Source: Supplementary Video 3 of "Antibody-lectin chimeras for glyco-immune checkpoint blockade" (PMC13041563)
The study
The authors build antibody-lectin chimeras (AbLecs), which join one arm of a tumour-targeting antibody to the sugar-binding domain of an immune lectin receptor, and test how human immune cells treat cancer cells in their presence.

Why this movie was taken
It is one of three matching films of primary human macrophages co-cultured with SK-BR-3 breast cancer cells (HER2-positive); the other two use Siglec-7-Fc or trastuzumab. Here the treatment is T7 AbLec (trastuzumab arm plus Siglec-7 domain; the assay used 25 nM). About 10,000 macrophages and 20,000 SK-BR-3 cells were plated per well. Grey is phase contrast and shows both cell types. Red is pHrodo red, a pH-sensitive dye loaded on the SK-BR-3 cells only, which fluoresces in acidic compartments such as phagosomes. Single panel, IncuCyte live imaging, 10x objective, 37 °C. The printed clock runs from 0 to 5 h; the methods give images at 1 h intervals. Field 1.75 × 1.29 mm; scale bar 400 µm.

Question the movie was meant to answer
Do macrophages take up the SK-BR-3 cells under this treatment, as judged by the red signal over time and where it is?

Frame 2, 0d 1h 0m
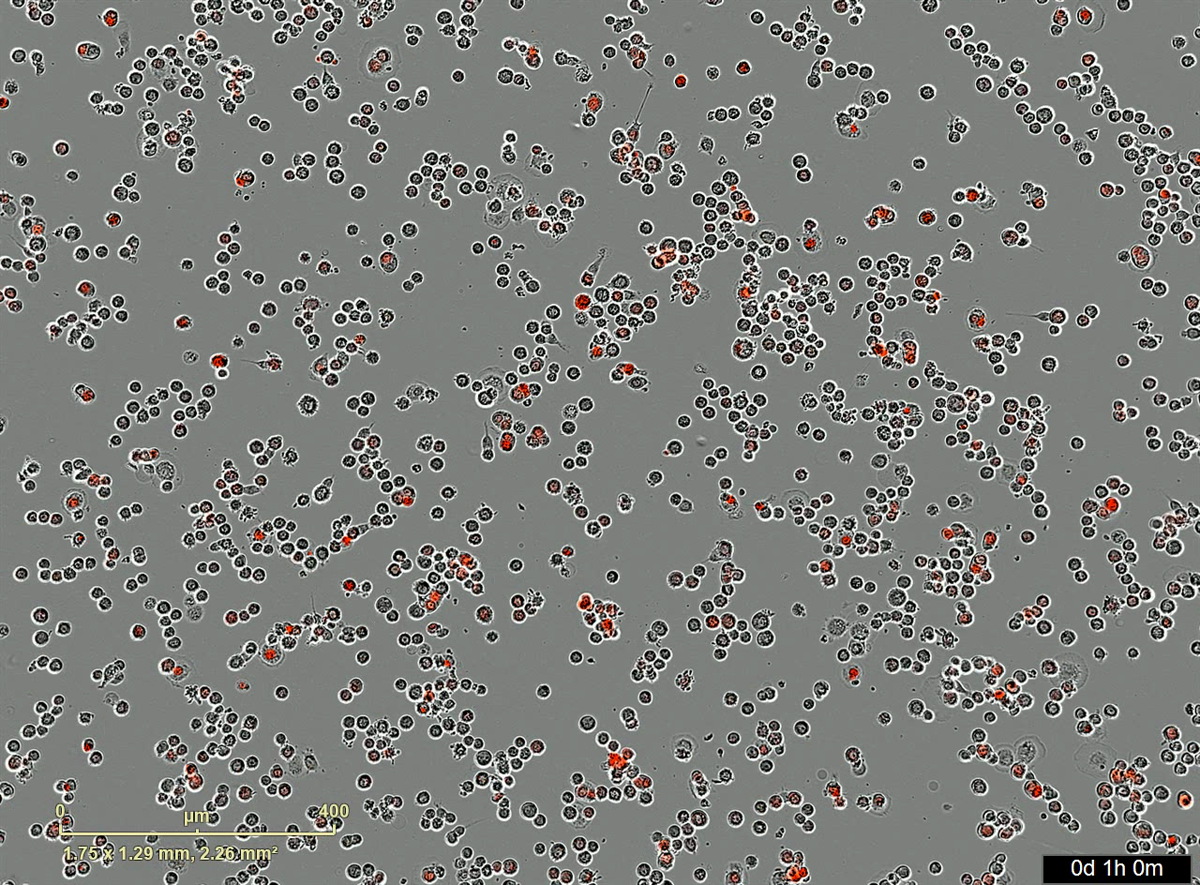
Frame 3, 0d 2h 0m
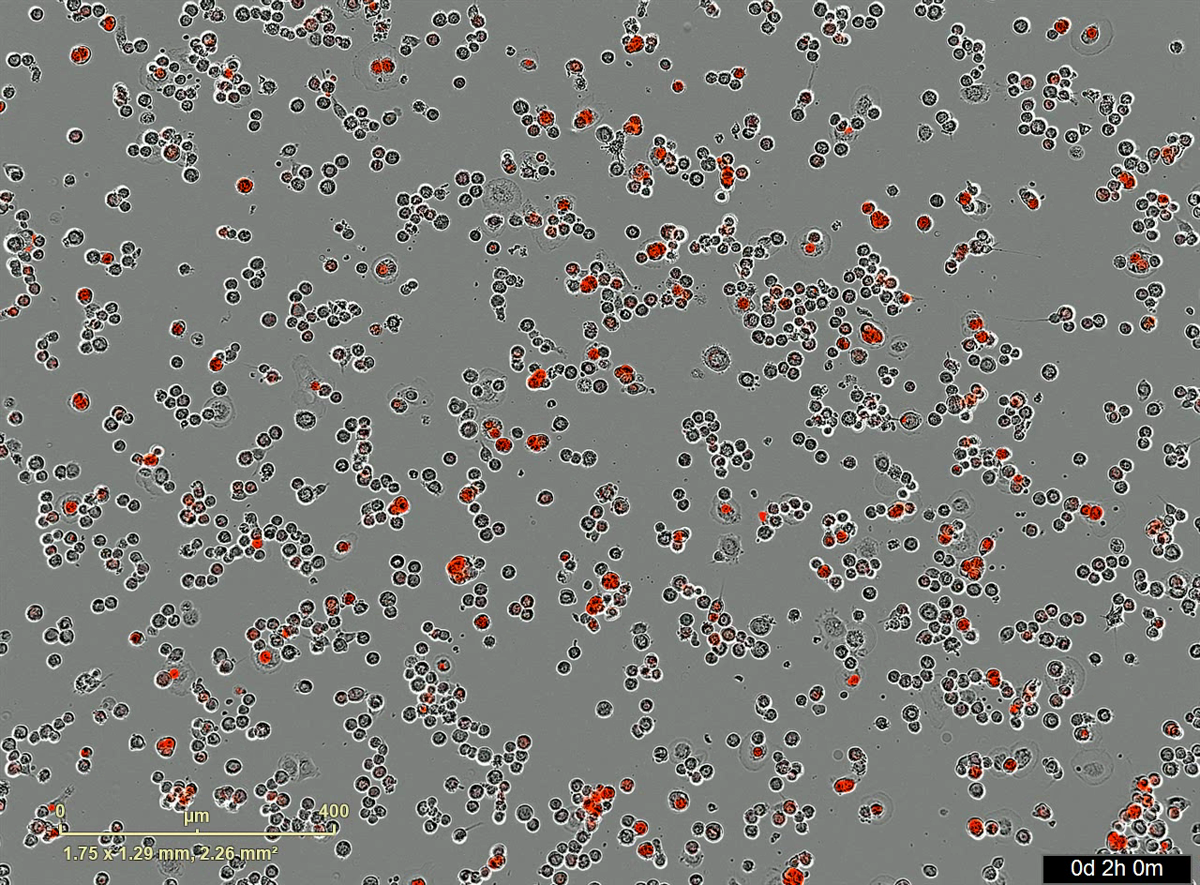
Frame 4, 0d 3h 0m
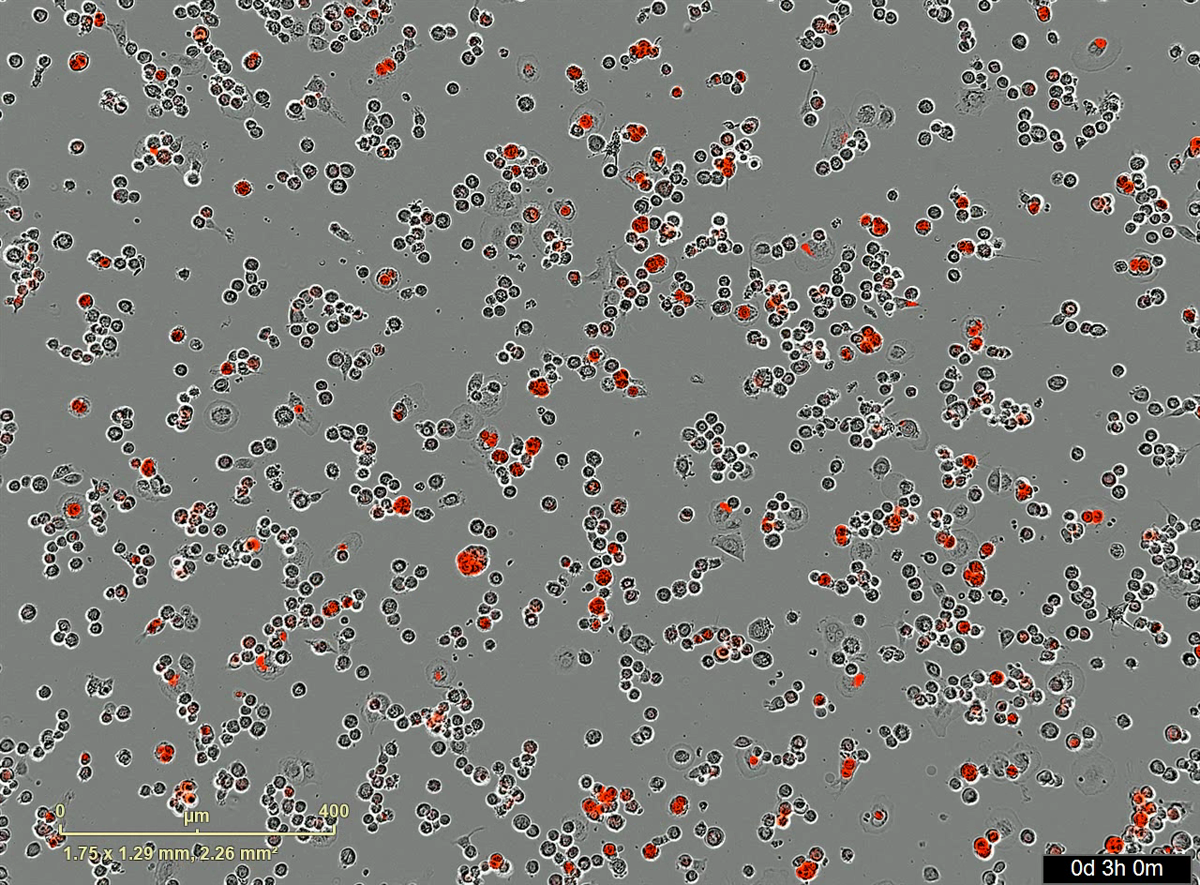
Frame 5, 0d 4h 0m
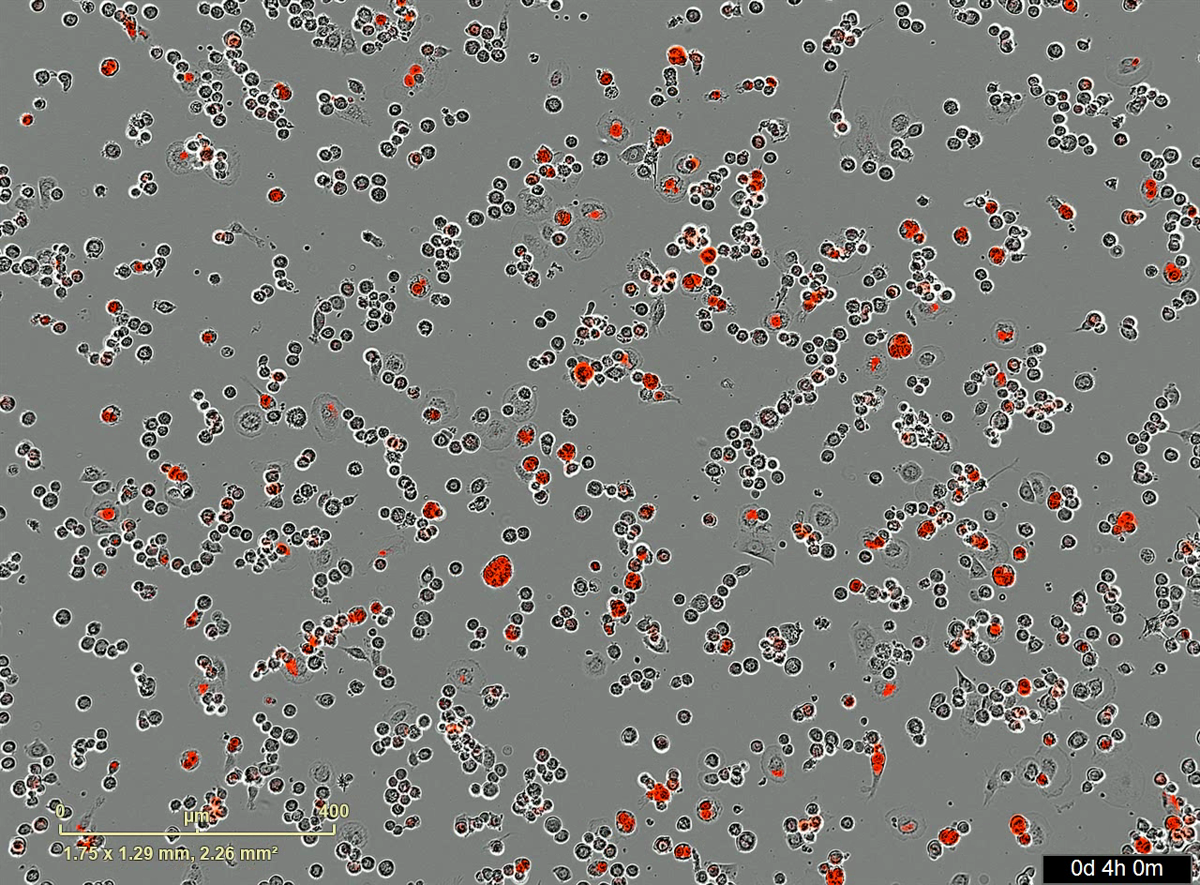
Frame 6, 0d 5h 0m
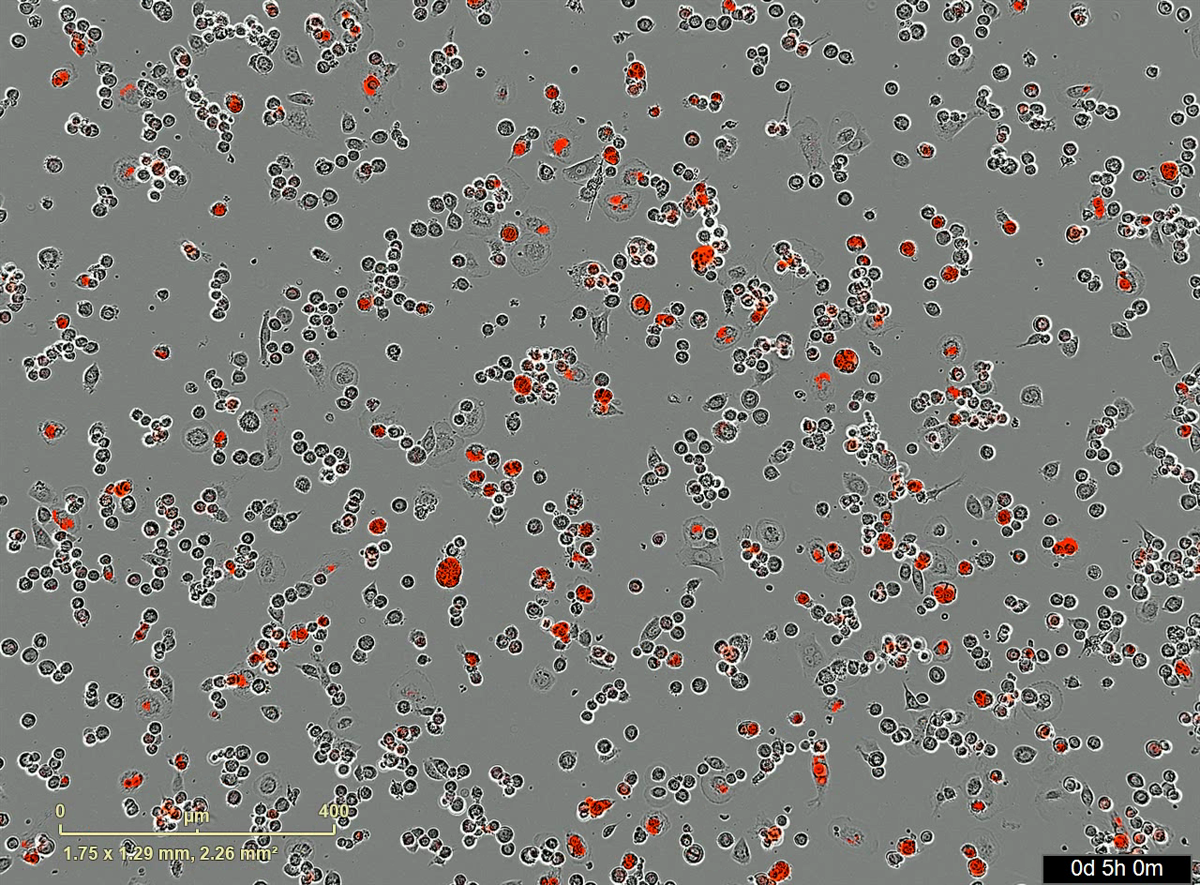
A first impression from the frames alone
Dim round cells build up as a rosette on an already fed macrophage without acidifying. Frames: at 3 h a few dim round cells lie near this fed macrophage. At 4 h about five sit on or against its skirt, and at 5 h it carries a tighter clump of roughly ten, most still dim. Established knowledge: target binding and internalisation are separate steps, and a recent antibody-coated meal can reduce later uptake. Inference: capture may outlast ingestion, so a fed macrophage could keep binding opsonised targets it can no longer swallow. This would make the late pHrodo plateau a block in engulfment rather than a shortage of contact. Some of the round cells could instead be unspread macrophages, or cells brought together by drift.

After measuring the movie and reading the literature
Cell clump on fed macrophages is not feeding-specific
Unlit round cells do pile up against one pair of fed macrophages, but this is one clump out of 76 red objects in the field, fed macrophages in general gain no such cells, and unfed macrophages in the untargeted control touch just as many.

The tests that would decide whether fed macrophages bind prey they cannot swallow need separate cell labels, an outside-only prey stain and frames every few minutes. This movie has none of these. What it allows is a count of contacts, and the counts do not favour the idea.

The clump is real. Small round cells gather between a compact red phagocyte and a spread macrophage with a red wedge of cargo. Dim cells close to the compact red cell rise from four to five to ten over 3, 4 and 5 h, the highest of 76 red objects at the end. Within 73 µm there are 15, 18 and 18 cells by detector and roughly 12, 18 and 20 by eye. So a few cells arrive first, and then the group mostly tightens. An earlier detector had suggested nobody arrived; it missed touching cells, and I withdraw that result. Several clump cells carry weak red, so "without acidifying" overstates it.

One clump is not a rule. Followed red objects gain no dim neighbours on average from 3 to 4 h (60 objects) or from 4 to 5 h (62), and a gain of three or more within 25 px is seen in two and one of them.

Nor do fed macrophages stand out. Among larger spread regions at 5 h, fed ones under AbLec touch 4.0 dim cells on average (10 regions), unfed ones 3.5 (33), and unfed ones in the Siglec-7-Fc control, which has no tumour-targeting arm, 4.1 (26). Per unit area the fed regions have fewer. One measurement went the other way: with all sizes included, fed regions had more contacts, but they were over four times larger. Ten fed regions is a small sample, and the texture-based outlines are rough, so a modest excess remains possible. By eye, one unfed Siglec-7-Fc macrophage collects about eight cells within an hour.

Who the round cells are is open. Macrophages were lifted and replated an hour before the prey, and displayed red does not separate the two types. What moves the cells together is untested.

The late plateau in red is present in this display but the clump does not explain it. Single macrophages holding several antibody-coated targets, with binding separate from internalisation, are published, as is loss of appetite after an antibody-coated meal. The source-paper passages and the two supplementary figures that I could open do not address clumping; its main figure images were not available.

Verdict: a real, extreme clump; the engulfment-block reading is unsupported.

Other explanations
1. Fed macrophages keep binding opsonised prey they can no longer engulf (0.05 for this clump). For: it touches two fed cells, grows, and total red is flat over 3-5 h (2.42M, 2.51M, 2.51M). Against: no gain in tracked red objects, no clear fed excess, equal contact without a targeting arm. The needed tests (minute-scale dwell, prey label, external stain) cannot be run on this movie.
2. Any macrophage, fed or not, gathers round cells (0.4 as a contributor). For: Siglec-7-Fc example and counts. Cause untested.
3. Many clump cells are unspread macrophages (0.4 for a sizeable share). Macrophages were lifted and replated 1 h before prey, 1:2; median displayed red is about zero or below, so identity is unresolved.
4. Some cells are internal and not yet acidified (0.1 for a few). Several show weak red.
5. Display saturation hides late uptake (possible in part): brightest red stays near 242, but the red-object count is also flat at 111, 112, 115.

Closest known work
Nearest: PMC3022012 (opened by passages): single RAW264.7 macrophages capture several rituximab-coated Ramos cells at once (Video S5), and conjugate formation and antigen internalisation are separate steps. Same: several targets held on one macrophage. Differs: B cells, 30 s imaging, trogocytosis, no fed/unfed comparison.
PMC13111440 (opened by passages): after one opsonised meal macrophages lose over 90% of Fc-receptor uptake on rechallenge (citing Pinney et al.); over 90% of anti-CD20 uptake falls in the first hour (citing Church et al.). Same: early uptake then plateau. Differs: lymphoid targets; loss tied to lower surface Fc receptors.
PMC4622648 (opened by passages): one macrophage engulfs five Daudi cells in about 15 min; no block.
PMC13264185, PMC12716991 (not opened; openings): hypophagia in solid-tumour assays; nibbling versus swallowing.
Left as new: nothing shown here.

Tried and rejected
The first cell detector undercounted tight clumps (overlay), so its constant 12/12/12 and its neighbour comparisons are superseded by a core-versus-halo detector checked by eye. Its density comparison between treatments is not relied on. Whole-frame phase correlation gave unreliable drift; offset voting on red objects was used. The all-size fed versus unfed comparison favoured the reader but was confounded by area, so regions of at least 400 px were compared. Baseline red could not separate prey from macrophages.

